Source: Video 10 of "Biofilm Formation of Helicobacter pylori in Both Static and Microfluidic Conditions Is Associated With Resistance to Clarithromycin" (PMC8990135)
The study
The authors compare clinical H. pylori strains with different resistance to clarithromycin, metronidazole and levofloxacin, measuring biofilm in static plates and in a Bioflux microfluidic system. Six strains chosen from the static screen were studied further.

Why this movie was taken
It belongs to a set of one-hour time-lapses, one per strain, used to follow autoaggregation. By file order this is most likely strain 3CML (resistant to all three antibiotics); the file's own caption does not name it. Bacteria (about 10^8 CFU/mL in BHI broth with 2% fetal calf serum) were put in both inlet and outlet wells of a microfluidic plate, with the flow off, at 37°C in microaerophilic conditions. Green is CellTrace CFSE, a non-toxic dye added to visualise the bacteria, imaged on an inverted fluorescence microscope. Single panel; one picture per minute for 1 h, so many movie frames are repeats. No printed clock or scale bar is visible in the frames supplied.

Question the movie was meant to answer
How does the area of the field covered by bacteria, and their arrangement, behave over one hour without flow?

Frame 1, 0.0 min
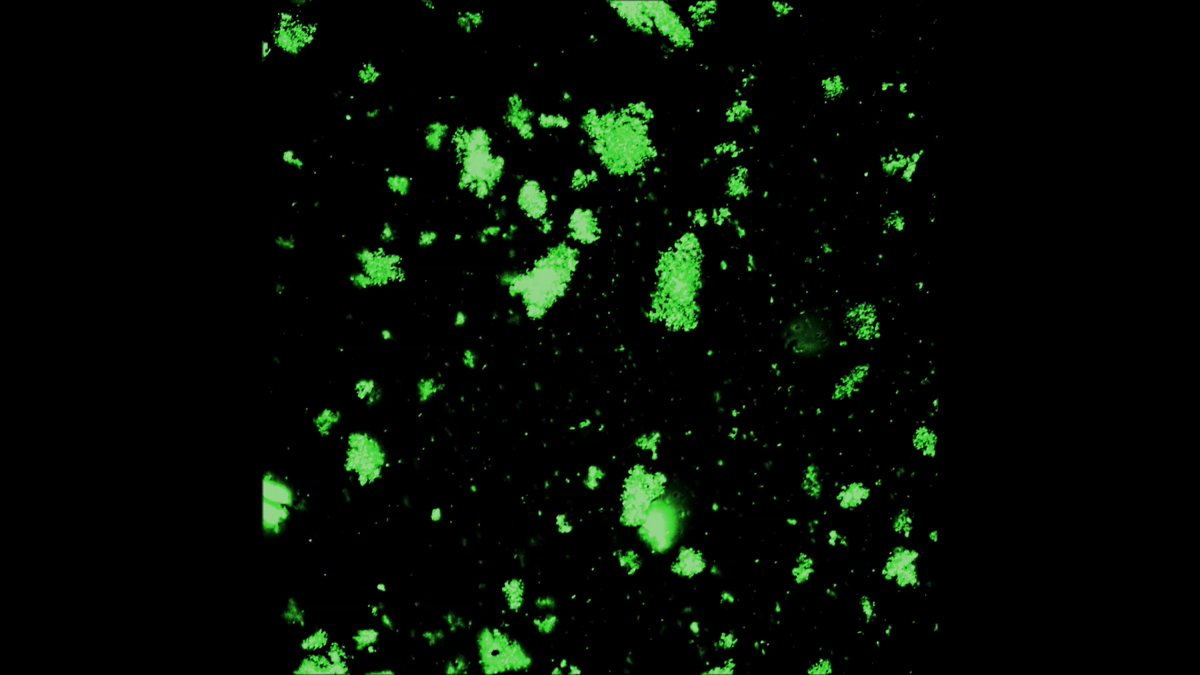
These are Helicobacter pylori cells, spiral Gram-negative rods that swim with polar flagella and, in many clinical strains, stick to one another. In one laboratory strain, aggregation needed the outer-membrane proteins AlpA and AlpB but not flagella or extracellular DNA (PMC13393416); in biofilms, flagella, vesicles and extracellular DNA have also been implicated. None of these is labelled here. CFSE enters cells, is cleaved by their esterases and binds their proteins, so it reports bacterial bodies, not matrix. With the flow off, cells and clumps can meet only by settling, diffusion, swimming or residual drift. H. pylori typically takes hours to double, so any large change in coverage within this hour would more likely reflect arrival, collision, rearrangement or loss than growth.

The population is already strongly aggregated at the first frame. Compact, ragged-edged clusters of many cells sit among small clumps and scattered specks, probably single cells or short chains, so the strain presumably clumped before or during loading. The largest aggregates have lumpy outlines, as expected if smaller clumps had joined them, and brighter interiors that suggest cells stacked several layers deep. One smooth, blurred mass against a sharp cluster probably lies at another depth, so not everything has settled on the surface. Wide bacteria-free gaps remain; the test is whether clusters merge, recruit loose cells, or stay put.

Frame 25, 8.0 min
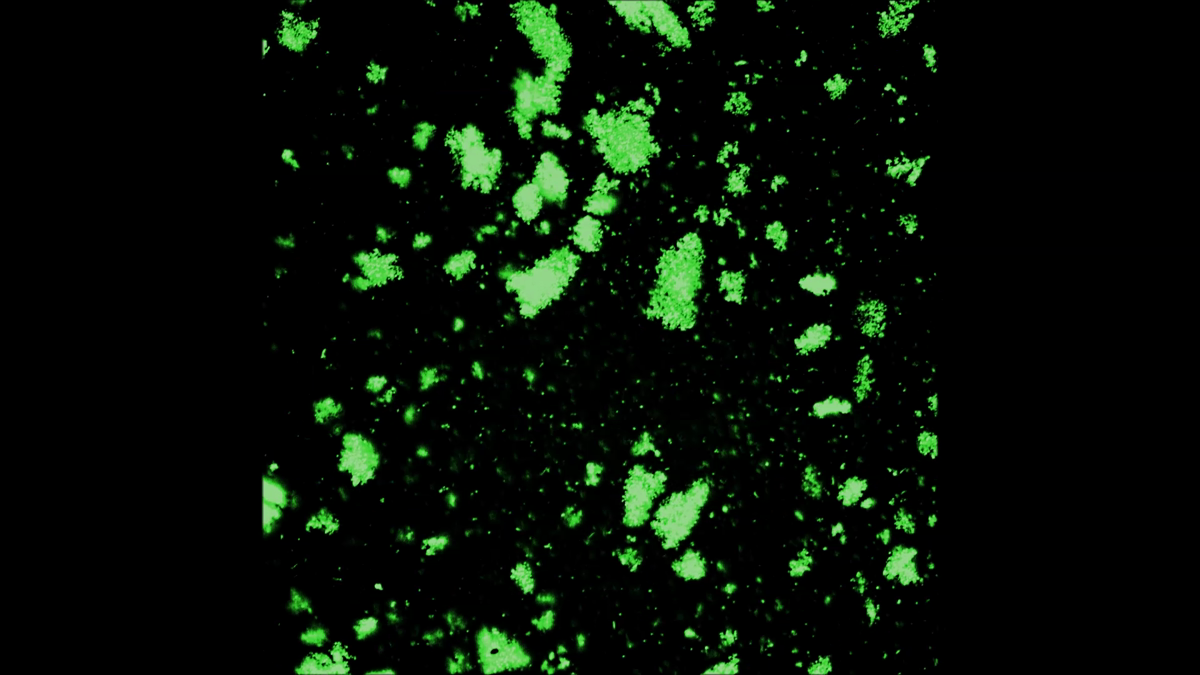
The cell population is gaining surface coverage mainly because ready-made aggregates are sinking onto it. Again and again, a clump appears as a faint haze and within a minute or two sharpens into a compact cluster, then stays almost where it landed. The blurred mass noted earlier did this, confirming that it lay at another depth, and a long aggregate near the upper edge followed after about 5 min. This fits gravity: clumps fall much faster than single cells, because settling speed rises steeply with size. Growth could not add such large bodies in minutes.

Landing also builds contacts. New clumps come down against or beside settled ones, forming a chain in the upper part, but the lower pair still keeps a gap between its members, so proximity alone has not fused them. The settled clusters hardly change shape, suggesting firm cell-to-cell cohesion and probably attachment to the floor. Single cells and tiny groups are also more numerous, arriving perhaps by slow settling or swimming.

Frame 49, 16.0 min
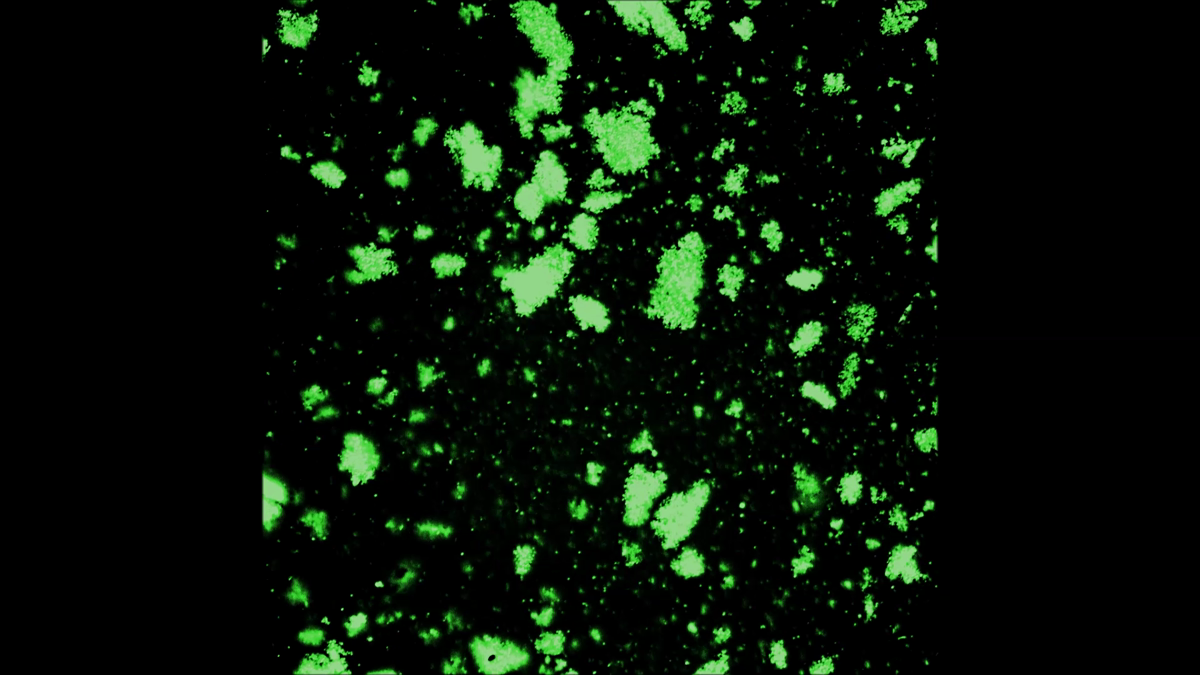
Settling of preformed aggregates still drives the gain in coverage, but it now comes as separate landings. One compact clump appeared out of focus just below the large central-left aggregate at about 13 min and was sharp a minute or so later, with a gap still between them. Another settled near the right edge soon after. By 16 min, a hazy mass lies over a small cluster in the lower right, possibly a clump coming down on top of it.

The earlier suggestion of firm attachment needs narrowing. The large upper-central, tall and upper-edge aggregates hardly move, but several small and medium clumps creep the same way, mostly leftward, and a rod-shaped clump turns as it slides. The large central-left aggregate has also begun to slip slightly left, so size alone does not guarantee anchorage. Shared motion points to weak residual drift or convection acting on loosely held clumps rather than to swimming. The clumps mostly keep their outlines, so cell-to-cell bonds appear stronger than their hold on the floor. Single cells and tiny groups keep increasing in the gaps, but most are not in the same place a minute later, so many are probably still suspended or motile rather than attached. No large aggregates have clearly fused.

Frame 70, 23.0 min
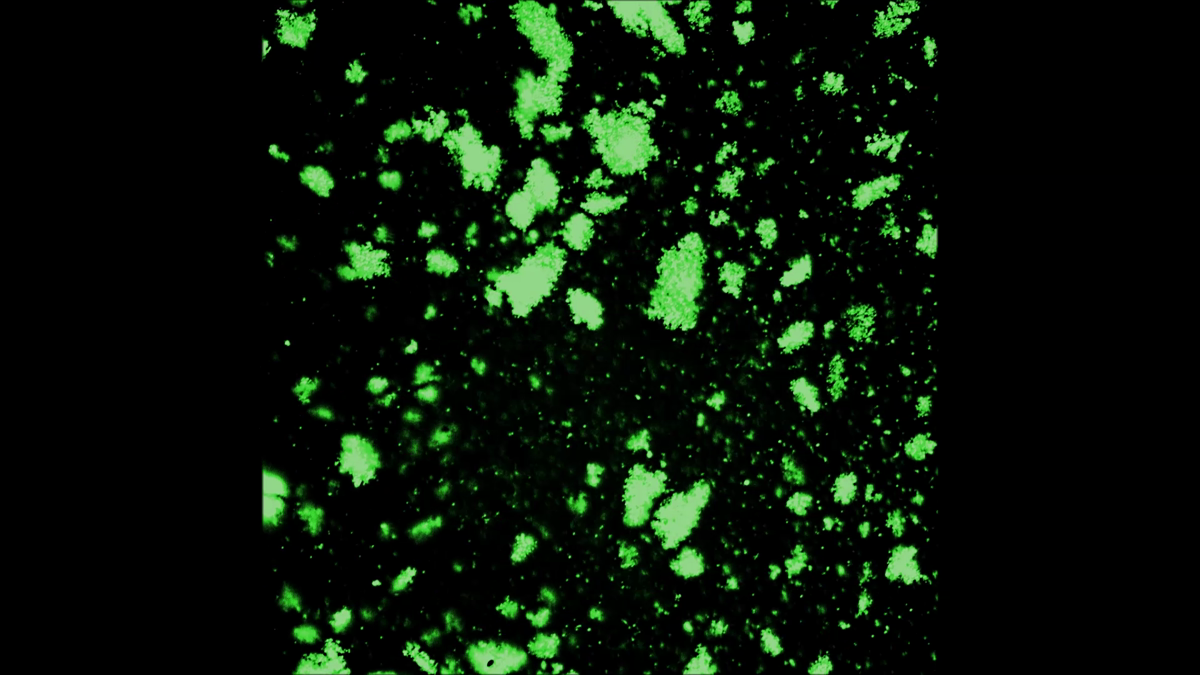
Landing clumps are now building contacts as well as coverage. At about 19 min, an out-of-focus clump came down beside the upper-left aggregate. By 23 min it is a sharp cluster reaching that aggregate's edge, while the small clump already there sits farther out, perhaps pushed aside. The large central-left aggregate also gained a small lobe on its flank after a haze settled there. This is growth by collision, though touching does not prove bonding. The hazy mass in the lower right resolved by about 17 min into separate clumps side by side, so the suggestion that it was landing on top of its neighbour is not supported.

The leftward creep is now stronger and reaches most small and medium clumps across the field; the two-lobed clump near the centre shifts as one unit, so its halves are probably bonded. On the right, two compact clumps turn in opposite senses without breaking up, as if weak drift were pivoting cohesive bodies around local points of adhesion. The large central-left aggregate slides too, by roughly a tenth of its width between 16 and 20 min, while the upper-central, tall and upper-edge aggregates stay put. The floor therefore holds some big bodies much better than others.

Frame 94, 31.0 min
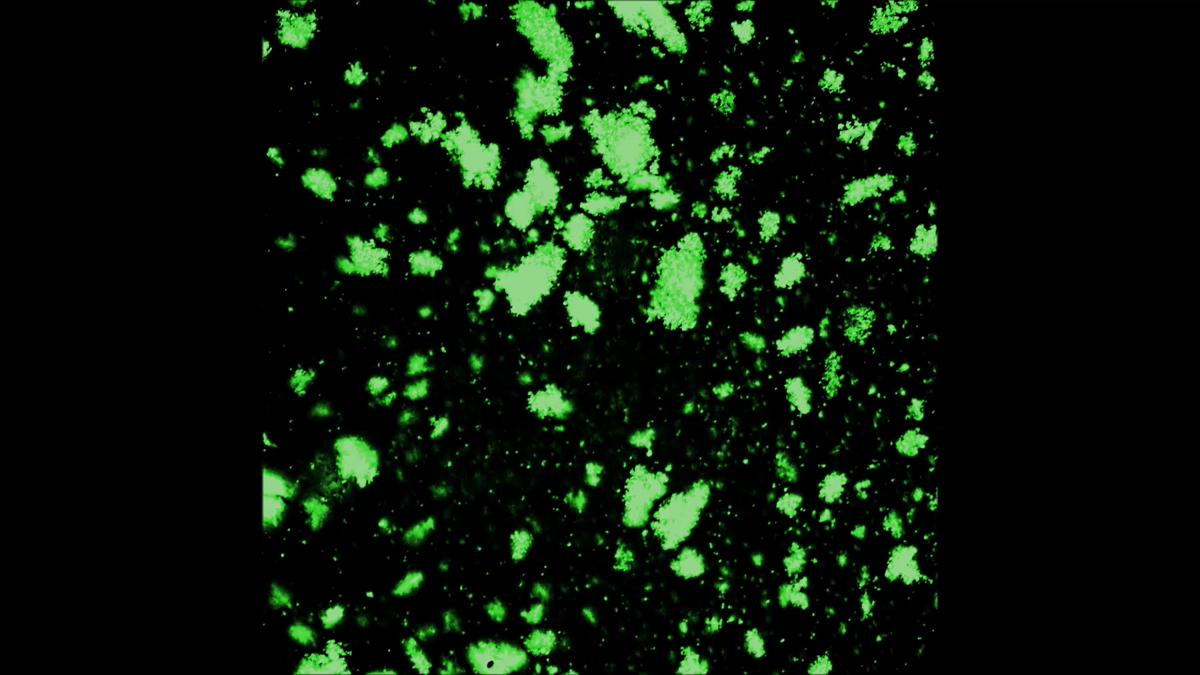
Sedimentation is still delivering preformed aggregates half an hour in, but in bursts. After a fairly quiet stretch, a compact clump appears in the bare central gap between 29.7 and 31 min, while others come down along the lower edge of the large upper-central aggregate, extending it toward its neighbours. Another clump passed from haze at 27 min to sharp focus by 28.3 min in the lower right. Fresh haze in the centre and beside a lower-left cluster suggests more cells are still arriving. These late landings probably fell from higher in the channel or drifted in.

Contact does not guarantee bonding: a small clump touching the flank of the large central-left aggregate at 23 min has separated by 31 min, so at least part of the flank growth I described was only a loose association. Drift probably pulled it away, since small and medium clumps still creep left while the largest aggregates hold their position and shape.

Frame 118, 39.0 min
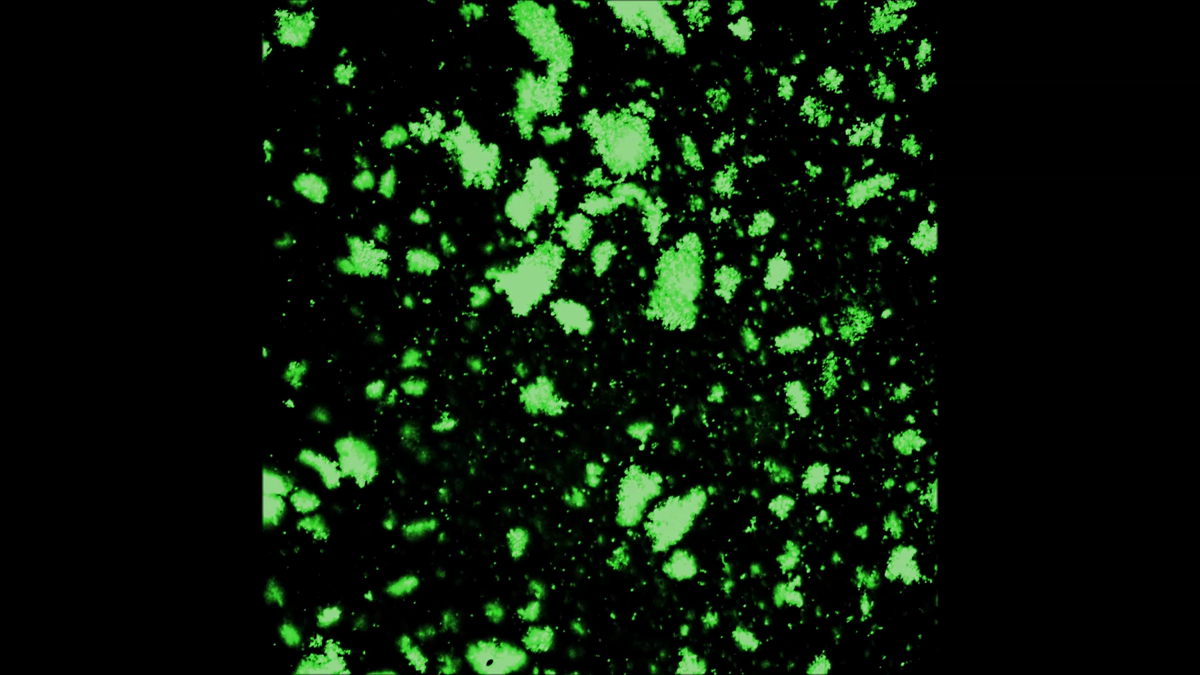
Sedimentation continues to bring in finished aggregates. Both hazes noted at 31 min became compact clumps by about 32 min, one in the central gap and one beside the lower-left aggregate, confirming that they were cells coming down. More clumps land on the right and near the left edge by about 35 min, one sharpening from blur into an open, lacy cluster by about 36 min, so packing density differs between clumps.

The clumps beneath the large upper-central aggregate did not fuse into it, as I suggested. The two bodies lying side by side there at 31 to 33 min join end to end by 34 min into an arch, one end meeting a smaller clump and the other reaching toward the tall aggregate. A narrow gap, crossed only by a thin thread of cells, separates the arch from the upper-central aggregate. The right-hand body was probably still settling, since it was hazy at its tip until 33 min, although a further clump may have landed there.

The lower pair now creeps left too, both members together and keeping their gap, which again shows that size alone does not ensure anchorage. The shape of the largest upper aggregates barely changes.

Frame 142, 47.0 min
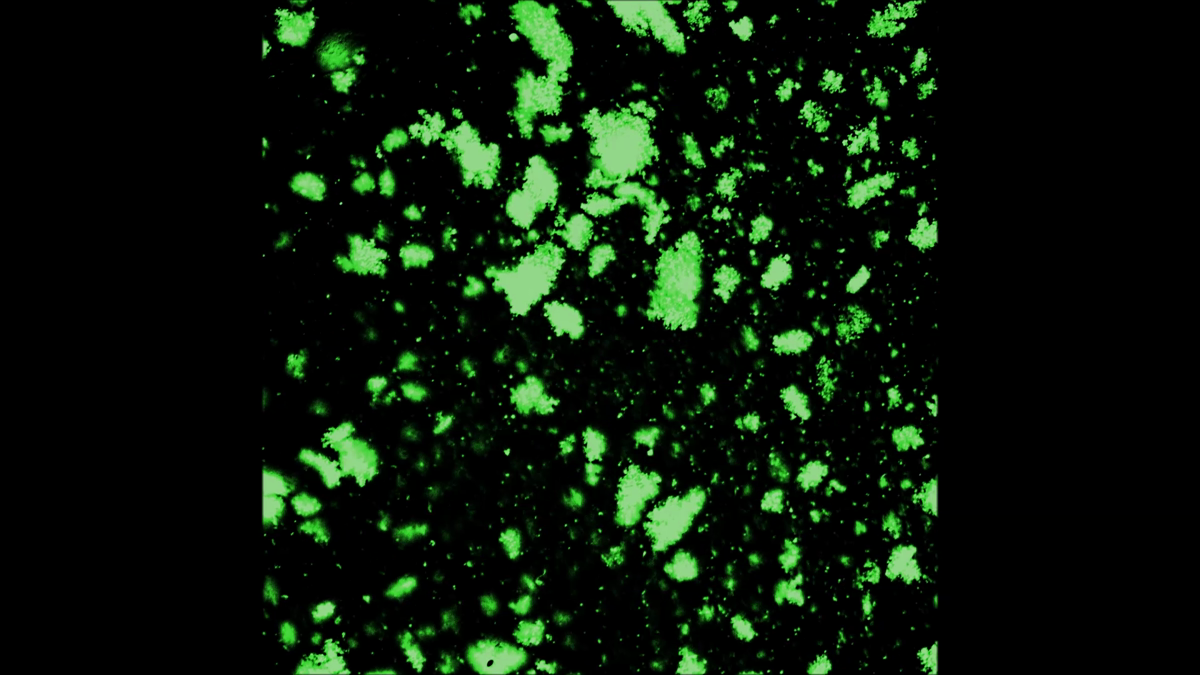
Preformed aggregates are still sinking in, and more of them now land against cells already on the floor, so coverage and clustering rise together. Left of the lower pair, a small clump comes down touching a settled one at about 41 min, but a gap has opened by 43 min. After a new haze above them at 44 min, another clump has landed by 45 min and joined the settled one into a column that persists at 47 min. Neighbouring arrivals thus have different outcomes, probably depending on how many adhesive contacts form.

Large aggregates are recruiting too. At 47 min cells appear against the lower-left flank of the large upper-central aggregate, filling a notch in its outline and enlarging it abruptly by roughly a sixth. Between 45 and 47 min another clump lands on the edge of the large lower-left aggregate. Both are too recent to show whether they bond. Two clumps land on the right by about 41 min, one resolving into a compact rod. A blurred mass at upper left suggests sedimentation is not exhausted.

Small and medium clumps still drift left, but more slowly than around 20 min, and the lower pair holds its place, so its earlier creep has stopped.

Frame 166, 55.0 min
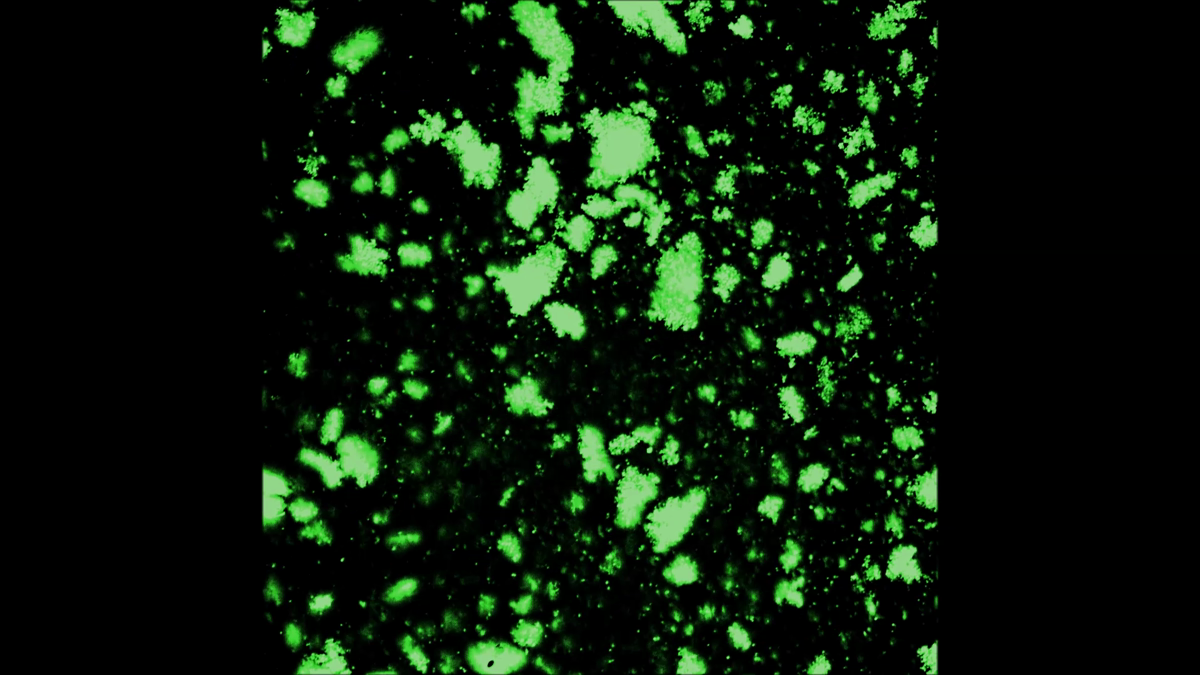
Settling clumps are still building clusters near the end of the hour. After a quiet stretch above the lower pair, a broad haze comes down at 53 min between the column and the small clump to its right. By 55 min, the column is wider and reaches almost to the edge of the pair's left member, the small clump has a new open extension, and another loose group lies beyond it. This arc was probably delivered by one loose aggregate that spread or broke up on landing, or by several falling together. The pair itself still keeps its gap.

Contact has opposite outcomes on two large aggregates. The clump that landed on the lower-left one has already parted from it by 48 min and pivots upright beside it by about 51 min. The cells that joined the upper-central aggregate at 47 min stay merged with its outline, a gain that lasts. The blurred upper-left mass has become an elongated clump, and a lacy one lands near the left edge by 51 min.

The shared leftward creep has died away: most clumps are now nearly still, with only some still edging left and a few edging right. The residual drift has probably relaxed, perhaps helped by adhesion to the floor. The large aggregates hold their positions.

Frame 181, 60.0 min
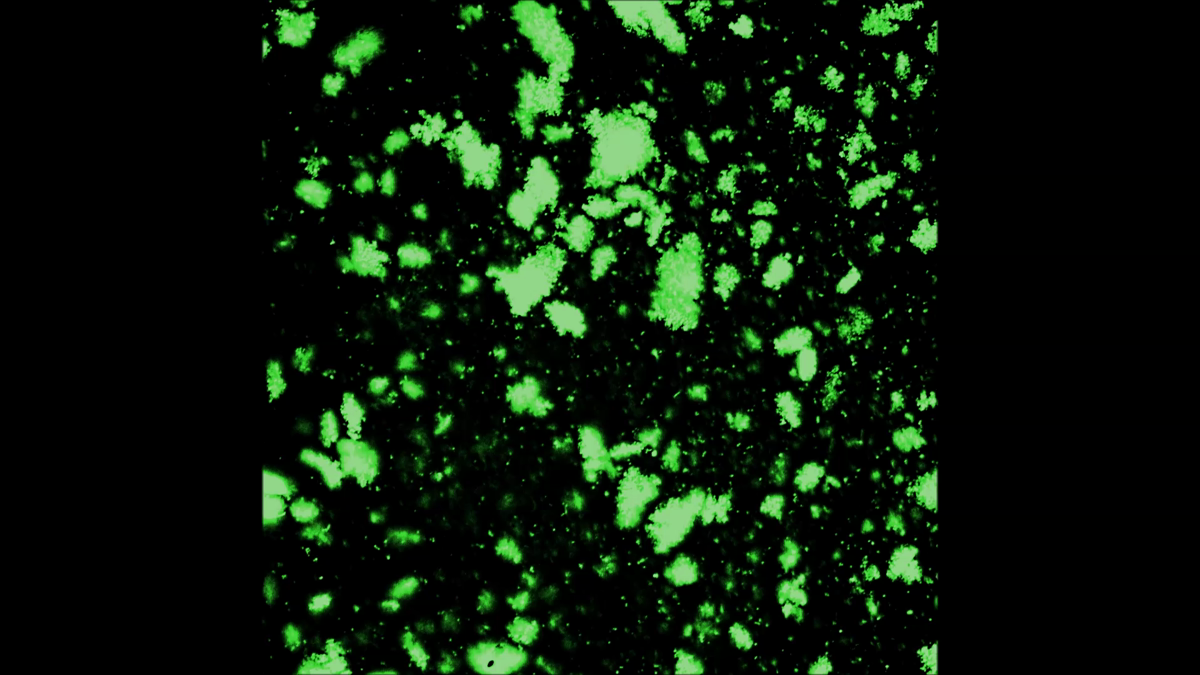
Preformed aggregates are still sinking at the end of the hour, several of them onto settled cells. At 58 min one appears as haze at the free tip of the lower pair's right member; by 59 min it is a lobed cluster touching that tip, lengthening the aggregate, though the pair's own gap persists. Another lands against a compact clump on the right, then between 59 and 60 min resolves or swings into an oval body touching its end. By 57 min a third has come down above the large lower-left aggregate, and it now reaches its edge. These contacts are too recent to count as bonds. Above the pair, the column and the open extension have drawn together into contact since 56 min, probably by local drift or relaxation of loosely held cells.

Over the hour, bacterial coverage roughly doubled, from about 11% to 24% of the field, mainly through sedimentation and too fast for growth. The loose cells and tiny groups stopped increasing long before, so the late gain comes from clumps. The cells remain a patchwork of cohesive clumps rather than a continuous layer. Most of the largest are nearly where they began, though the central-left one has shifted by about a quarter of its width. Sticking within clumps is evident, but much of the aggregation predates the movie.

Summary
H. pylori cells in this strain live largely as cohesive aggregates, many already formed at 0 min. With flow off, gravity did most of the work: clumps appeared as haze, sharpened within a minute or two and joined the surface population. The blurred mass beside a lower cluster at 0 min had become the second member of a pair within minutes, and a long aggregate landed at the upper edge at 5–7 min. Arrivals continued in bursts, including the central clump at 31 min, cells joining the large upper-central aggregate at 47 min, those above the lower pair at 45–55 min and one at the pair's tip at 58–59 min. Single cells and tiny groups increased for about 15 min, then levelled off; most were not in the same place a minute later, so they probably exchange with the fluid.

Small and medium clumps crept left and pivoted on weak drift, which began after about 8 min, was strongest near 16–23 min and had faded by 47–55 min. The large upper and tall aggregates held position, but the central-left one slid by about a quarter of its width and the lower pair shifted slightly. Some contacts persisted; others parted, as beside the large lower-left aggregate by 48 min. Cohesion within clumps therefore seems stronger than many new clump-to-clump or clump-to-floor contacts. Growth was probably minor.

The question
The movie answers this partly. Bacterial coverage roughly doubles, from about 11% of the field at 0 min to 18% near 15 min and 24% at 60 min, so the first quarter-hour brings over half the gain. The arrangement stays patchy: clusters become more numerous and closer together, some touch, but no continuous layer forms. The tall aggregate keeps a similar outline from 16 to 60 min; the upper-central one enlarges by roughly a sixth at 47 min. Three sibling fields end at about 4–10% coverage at the same brightness cut, though their display settings may differ.

The movie does not cleanly measure autoaggregation, because much clumping came before imaging and sedimentation changes coverage without new adhesion. That matters because later work with the same strains takes the rate of field coverage as the speed of autoaggregation (PMC11513322). Coverage comes from one field at essentially one focal plane, and the strain identity is inferred.

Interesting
First, touching clumps had different fates: cells that met the upper-central aggregate at 47 min stayed, while a clump that met the lower-left one at about the same time parted within minutes. Bonding may need enough adhesin or matrix contacts. I am confident of the separations, less so of the cause. Gentle flow steps, alpA or alpB mutants, or proteinase K could test it; in a laboratory strain, proteinase K blocked aggregation while DNase did not (PMC13393416).

Second, open, lacy clumps and compact ones coexist, and a sparse cluster on the right stays open for the hour. Cells may differ in adhesiveness, or clumps in age. The difference is clear, its origin uncertain. Confocal stacks with matrix and viability stains, plus tracking from loading, would help.

Third, the tall and central-left aggregates become more uniformly bright, mostly in the first 15–25 min, while specks nearby do not brighten or blur. A field-wide dye, focus or display change is therefore less likely than cells settling on top or packing tighter, but the display is near its ceiling inside aggregates. I am fairly sure of the change, unsure of its meaning. Calibrated confocal imaging with a constitutive fluorescent protein would separate these.

